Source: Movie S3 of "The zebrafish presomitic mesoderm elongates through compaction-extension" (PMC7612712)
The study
The authors ask how the presomitic mesoderm (PSM), the tissue that is segmented into somites, lengthens during mid-to-late somitogenesis. They combine 3D tissue measurements in fixed embryos, photolabelling and live cell tracking.

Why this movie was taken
It supplies the cell tracks for the analysis of movement. An h2b::GFP embryo (nuclei labelled, grey), with no other treatment stated, was anaesthetised, mounted in agarose with its posterior part freed, and filmed by two-photon microscopy at 28°C. The tracking movies span the 14-26 somite stages; the exact stage here is not given. Images are registered to a reference frame at the tail end, to remove whole-tail movement and uncurling. Nuclei were tracked automatically in 3D and tracks outside the paraxial mesoderm were removed by hand; one lateral half was kept. Coloured lines are tracks, coloured by anterior-posterior position according to the movie legend (the related figure legend says by time). Single panel; the printed clock (h:min:s) runs from 0 to 2 h over 48 frames. No scale bar is visible.

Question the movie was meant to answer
How do individual paraxial mesoderm cells move relative to the tail end and to one another, and does this differ along the tissue?

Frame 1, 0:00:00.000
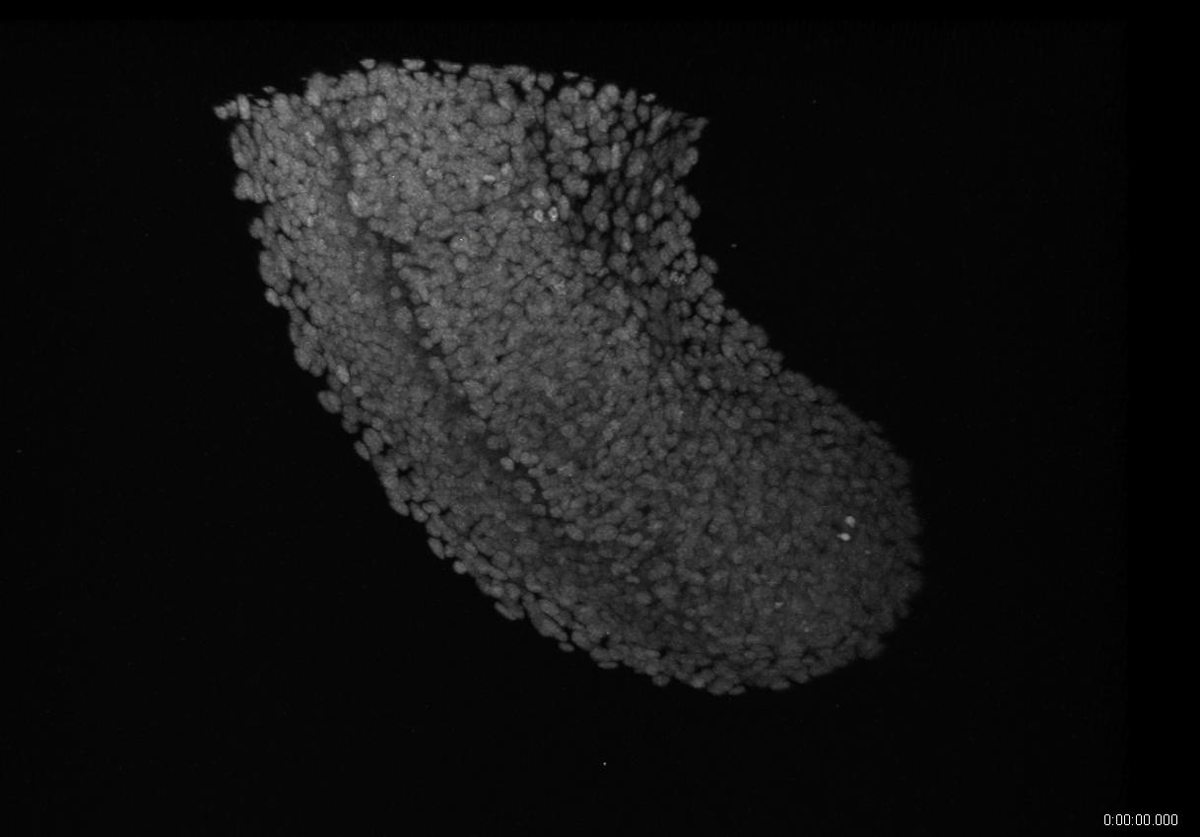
The growing tail of a zebrafish embryo is adding paraxial mesoderm at its posterior end while turning older mesoderm into somites at its anterior end. H2B-GFP binds chromatin, so it marks nuclei of every tissue, and identity must be read from position and packing. The rounded tip is the tailbud. The long convex side is probably dorsal, where a dark, nucleus-poor cleft separates the likely neural tube from the broad band of densely packed PSM. Looser nuclei lie along the concave, probably ventral, side, and flattened surface nuclei outline the tail.

From other work, tailbud progenitors are known to mix extensively as they enter the PSM; cells then become less motile and more cohesive as Wnt and FGF signalling falls, before segmentation. The PSM could lengthen through new cells entering, growth, or rearrangement such as convergence and extension. Because images are registered to the tail end, tracks will show cells being left behind by the tip and whether neighbours separate.

At time zero the PSM is continuous and crowded, with no tracks yet; a faint furrow anteriorly may be a somite boundary. Two small, bright nuclei in the tailbud have condensed chromatin, either a dividing pair or dying fragments. Motion cannot yet be judged.

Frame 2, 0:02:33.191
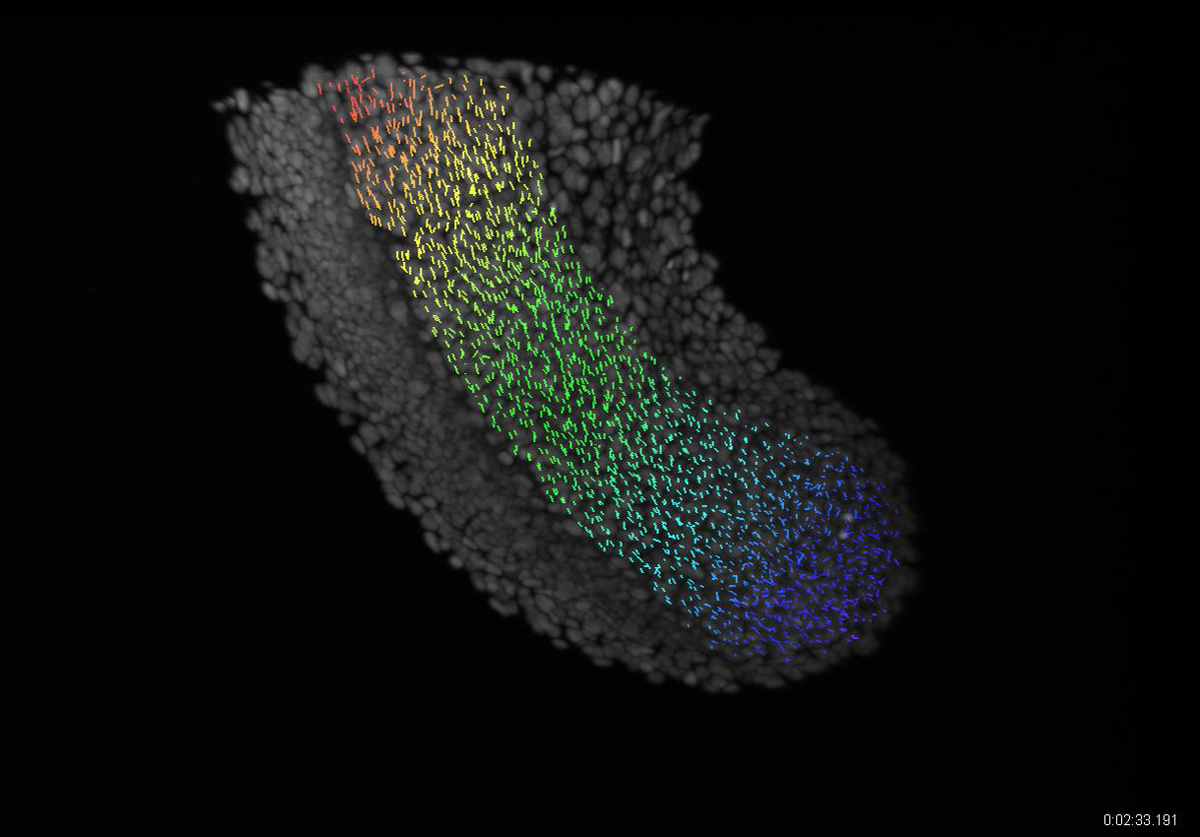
The paraxial mesoderm already shows a regional difference in movement. Through the PSM and the more anterior tissue, neighbouring nuclei have short tracks lying roughly parallel to one another and mostly along the body axis. In the tailbud, adjacent tracks point in many directions. This fits what is known from other work, with loosely held progenitors exchanging neighbours posteriorly and cells moving as a more cohesive sheet anteriorly.

The evidence is still thin. Most nuclei have shifted by less than about one nuclear diameter in 2.5 minutes. Because the images are registered at the tail end, leftover uncurling or whole-tissue drift could align the anterior tracks without any active migration, while localisation error could scatter the tailbud ones. The tissue outline has barely changed, so neither elongation nor convergence can be claimed.

The tracked band supports the earlier placement of the PSM beside the probable neural tube. The two condensed tailbud nuclei have not clearly separated, which leaves division or death unresolved.

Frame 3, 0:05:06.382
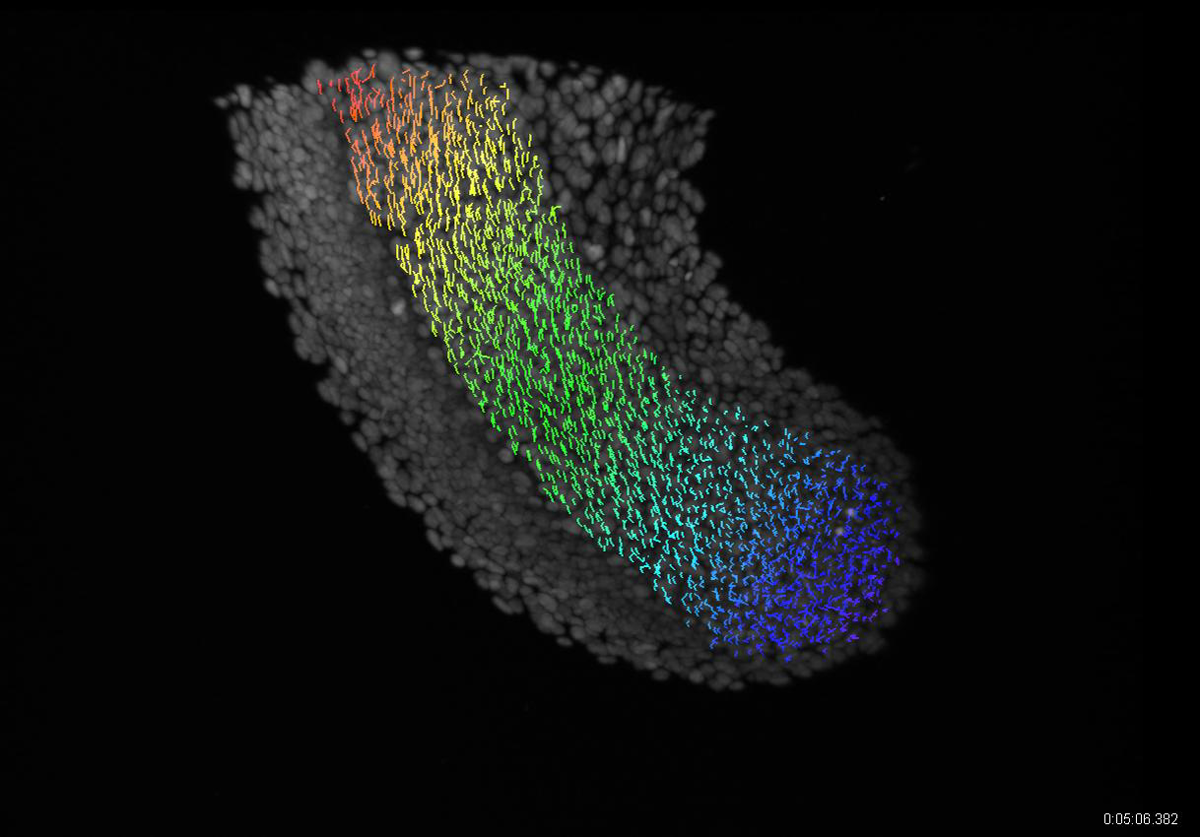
Paraxial mesoderm cells keep the regional pattern seen earlier. Through the PSM and anterior tissue, tracks have lengthened mainly along the body axis, and many neighbouring nuclei bend in similar ways, as expected if they are carried together. In the tailbud, many tracks now have hooks or V shapes that differ between adjacent nuclei. These cells change direction within minutes and gain little net distance, which fits the mixing known from other work, although tracking error still contributes.

Displacement is generally greater farther from the tail end. Gradual stretching of the PSM could produce this, but so could residual rotation or uncurling around the registered tip. The shared bends point to whole-tissue motion or registration jitter rather than individual migration. The band has not visibly narrowed, so convergence remains unsupported.

The two condensed tailbud nuclei are slightly farther apart. That would suit separating daughters, but the shift is too small to exclude dying fragments.

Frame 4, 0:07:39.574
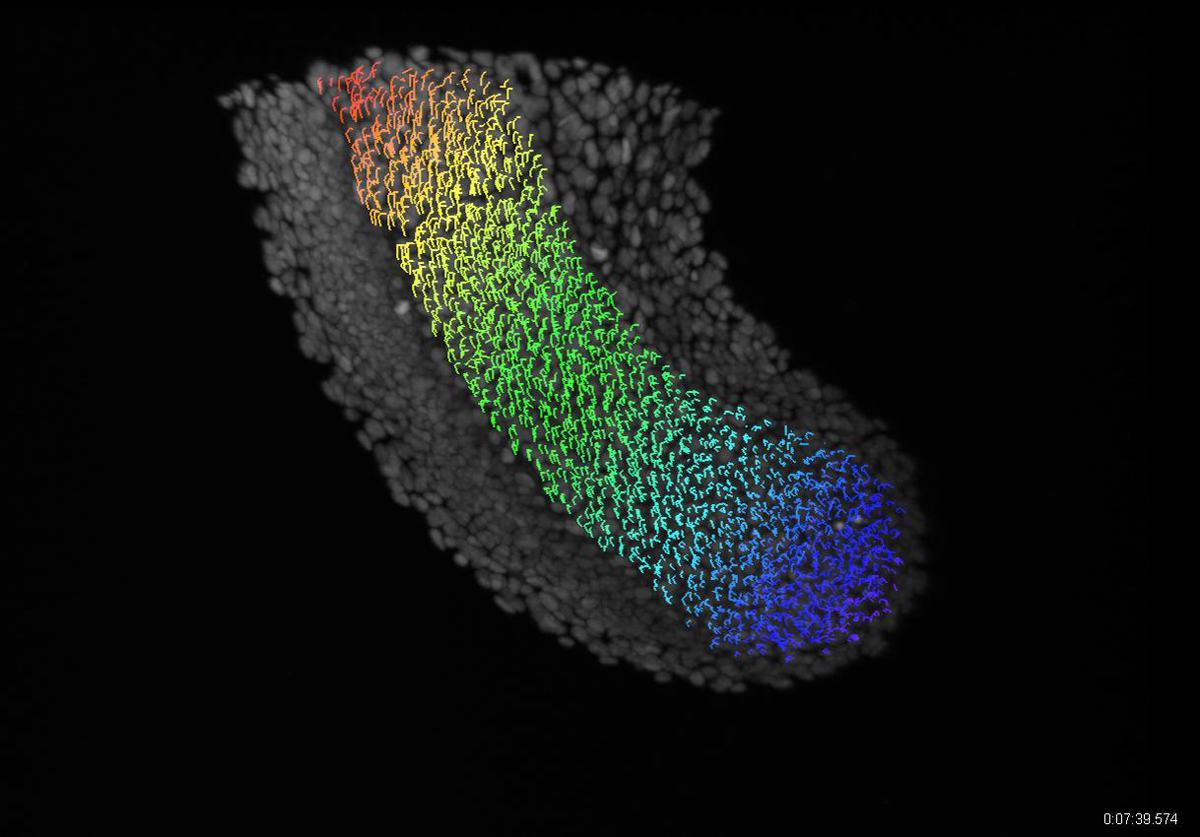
The paraxial mesoderm moved mainly as one body over this interval, so little of the new displacement reflects cells rearranging. Nearly every PSM and anterior track has gained the same hook toward the ventral side. Untracked bright nuclei beside the probable neural tube and in the ventral tissue shifted the same way, by a similar amount. Residual tail movement or imperfect registration explains this better than migration. It is not convergence either, because the dorsal and ventral edges of the band moved together and its width is essentially unchanged.

Many tailbud tracks share this bend, but adjacent nuclei there still differ more in path than PSM neighbours do. That local disagreement, rather than the hooks themselves, is the better evidence for mixing, so my earlier reading of tailbud hooks as individual turns was too strong.

The two condensed tailbud nuclei have changed orientation without moving farther apart, which weakens the separating-daughters reading; their fate remains unclear.

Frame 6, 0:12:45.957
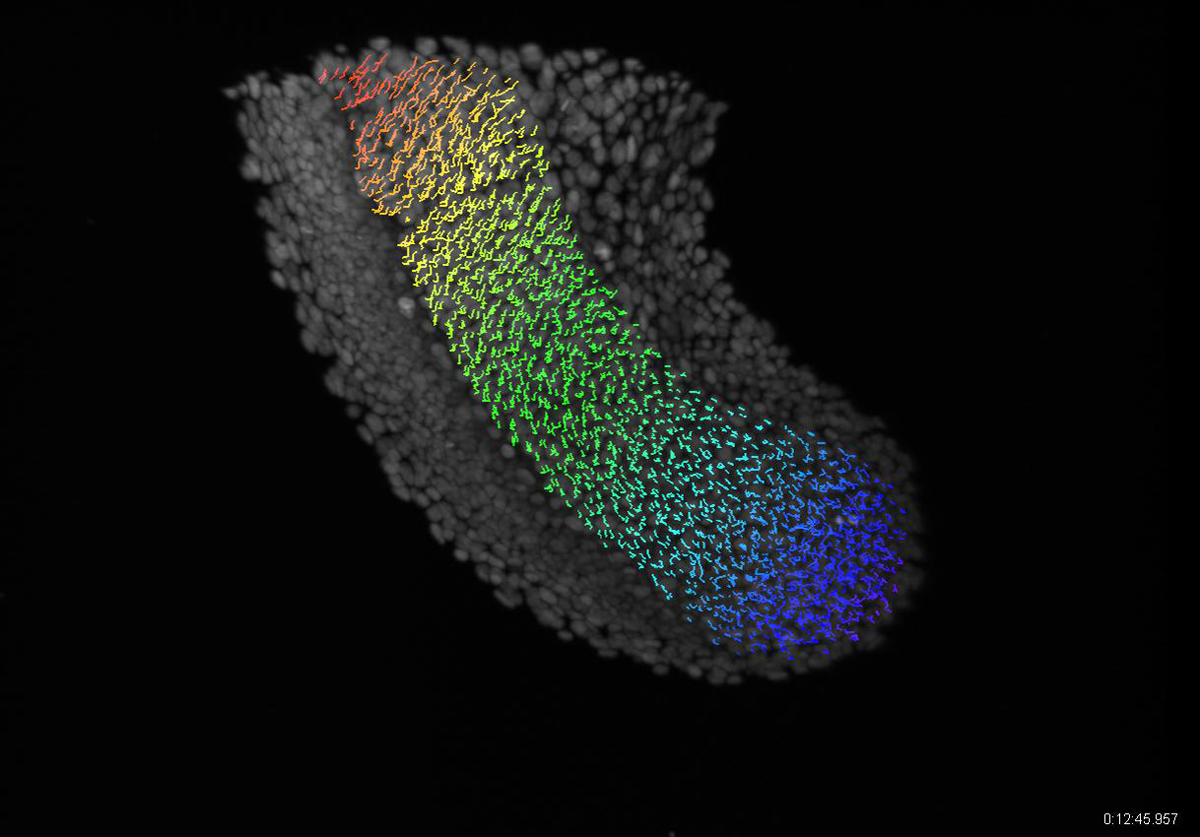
The paraxial mesoderm is still being carried largely as one piece. Anterior cells moved farthest, both anteriorly and toward the ventral side, while mid-PSM cells show shorter net shifts. Bright untracked nuclei in the probable neural tube and ventral tissue, along with the anterior edge of the explored tail, shifted in the same general direction. Displacement that grows with distance from the tip and lies partly across the axis suggests residual rotation or uncurling about the registered tail end, so it says little about PSM extension. The band has not measurably narrowed.

The earlier strokes have dropped out of the tracks, so each line appears to show only the last several minutes, and its length should not be read as total path.

In the tailbud, adjacent tracks still disagree in direction, which keeps local mixing plausible. The dorsal notch between two anterior cell blocks persists as both move together, supporting a somite boundary. The condensed tailbud nuclei remain close together, their fate unresolved.

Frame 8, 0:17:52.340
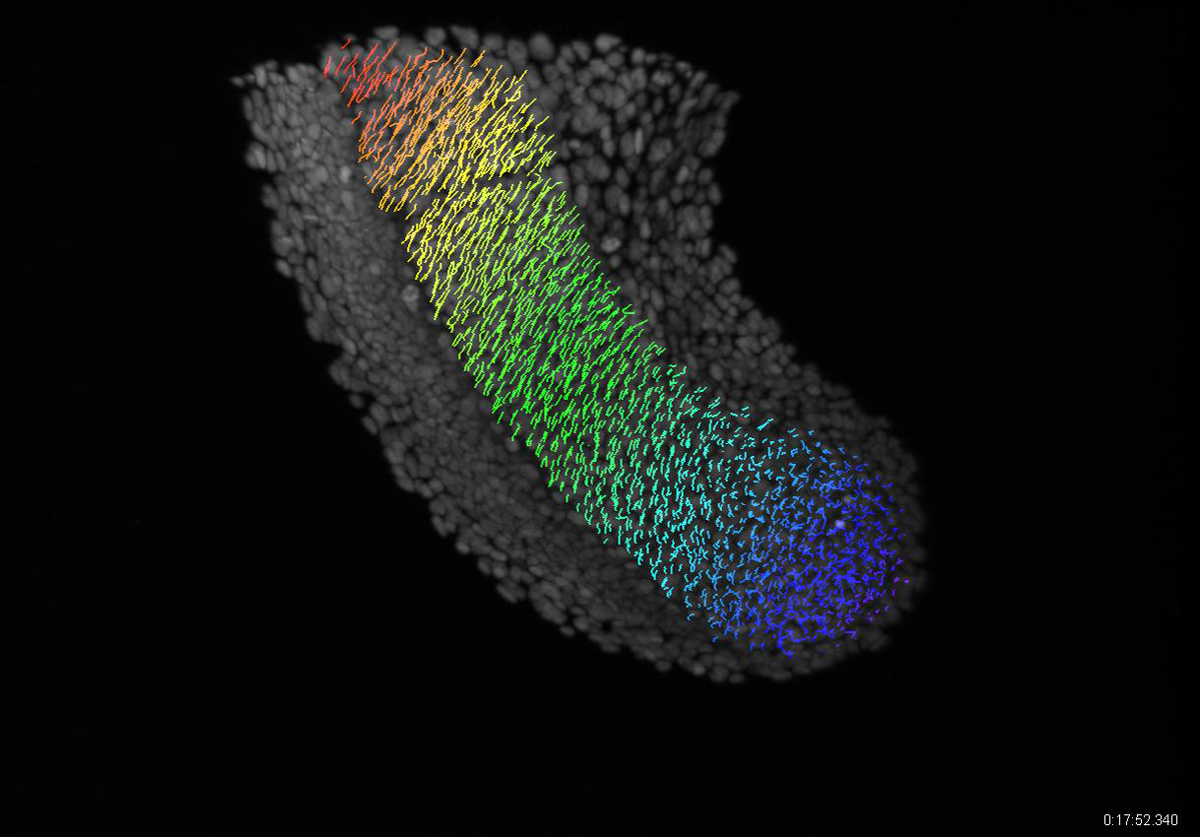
The paraxial mesoderm is still swinging as one coherent body, now along a steadier path. From the anterior cells through most of the PSM, neighbouring tracks have straightened into nearly parallel lines pointing anteriorly and ventrally, and they shorten progressively toward the tailbud. Untracked nuclei in the probable neural tube and ventral tissue moved the same way, by roughly a nuclear diameter or less, while the tip stayed put. This pattern fits a small rotation about the registered tail end, probably residual uncurling. The parallel tracks therefore show that PSM cells keep their neighbours, but not that they migrate or that the tissue extends; its width is little changed.

Tailbud cells, close to this pivot, have short tracks that still disagree between neighbours, consistent with local mixing.

A track-poor line now extends ventrally from near the dorsal notch, strengthening the somite-boundary reading. Both condensed tailbud bodies are still present, now a little over one nuclear diameter apart, but one has dimmed. Their spacing has wavered rather than grown steadily, so neither division nor death is settled.

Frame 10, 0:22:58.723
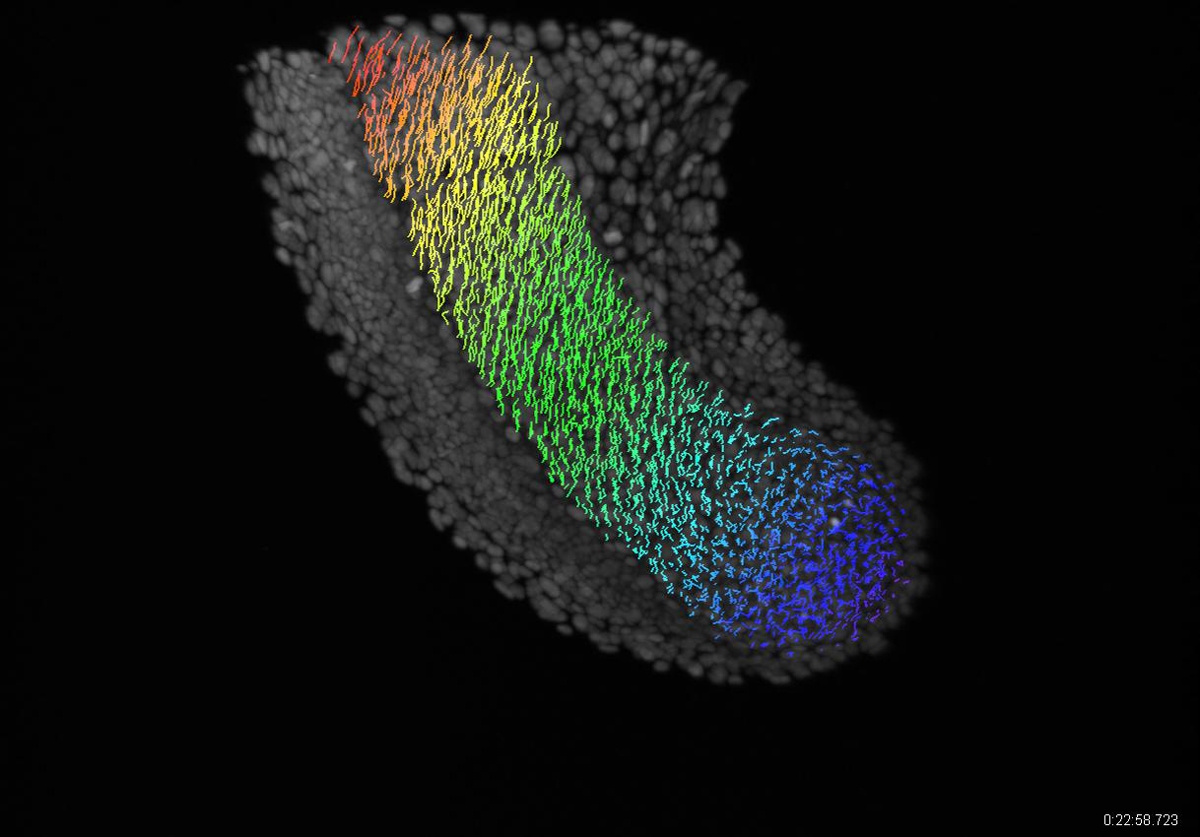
The paraxial mesoderm keeps moving as a cohesive sheet, and PSM cells hold their neighbours as it does so. Their tracks have lengthened and turned more directly anterior, with less ventral drift. Bright untracked nuclei in the probable neural tube and ventral tissue moved in a broadly similar way, so this shows no clear sliding of PSM past its neighbours. Displacement still falls toward the almost fixed tip, as continued rotation or uncurling would produce. A small contribution from axial stretching is possible, but the band has not clearly narrowed, so convergence remains unsupported.

Coherence fades gradually: tracks through the posterior PSM still align, whereas tailbud neighbours make short, differently directed moves. This again fits local mixing, with little net displacement.

The dorsal notch persists at the probable somite boundary, although the track-poor line is harder to follow now that longer trails cross it. The two condensed tailbud bodies keep their spacing and both have brightened slightly; neither decondenses as a daughter nucleus would after anaphase.

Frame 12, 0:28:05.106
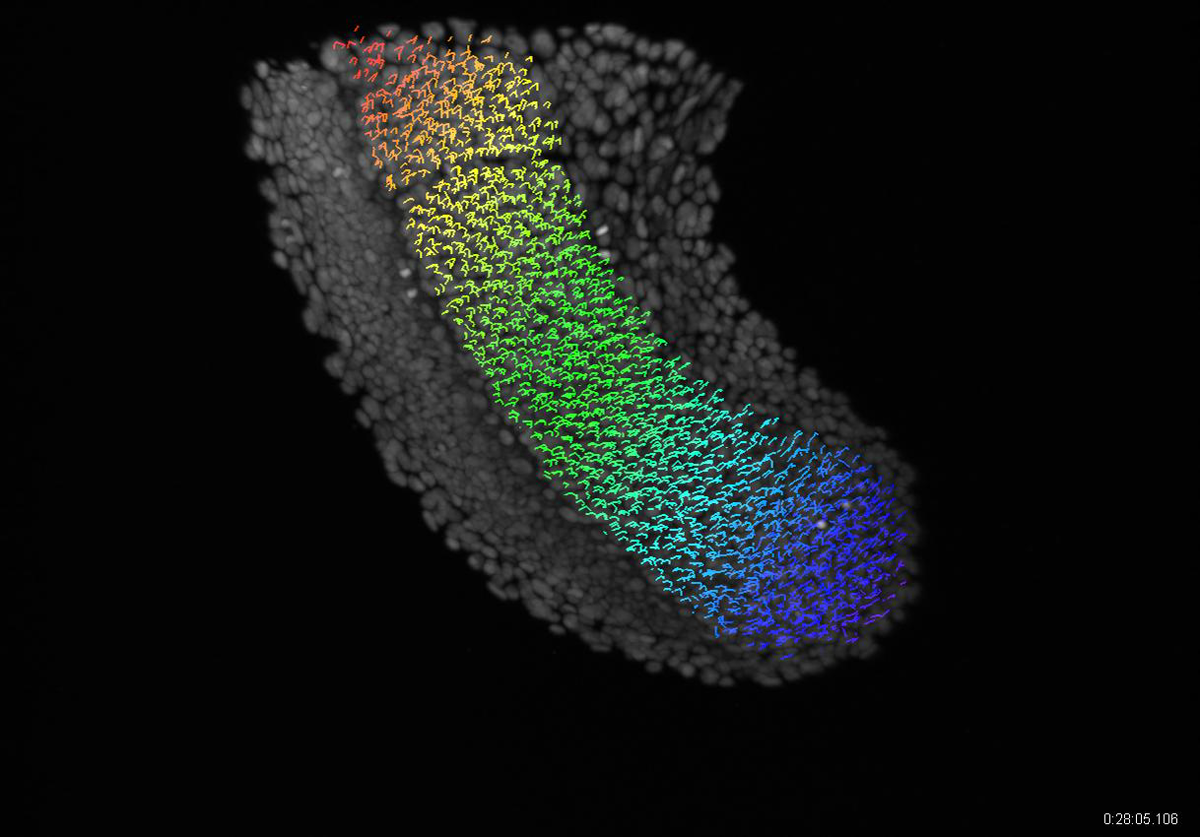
The whole tail shifted dorsally over this interval, so the new displacement says little about how PSM cells rearrange. Nearly every track, from the anterior cells to the tailbud, ends in a similar dorsal turn, and untracked nuclei in the probable neural tube and ventral tissue moved broadly the same way. Even the tip shifted, so residual tail movement or a registration step explains this better than rotation about a fixed pivot. The alignment of tailbud tracks probably reflects this shared shift and does not show that mixing has stopped.

The steady anterior drift has slowed or paused, and the PSM has not visibly narrowed. The track-poor gap now crosses most of the band, strengthening the somite-boundary reading.

Outside the PSM, a bright compact nucleus beside its ventral edge, and another in the probable neural tube, have each become a separated pair. Both are probable divisions. The two condensed bodies in the tailbud remain, one brighter than before and now nearly two nuclear diameters apart, still compact.

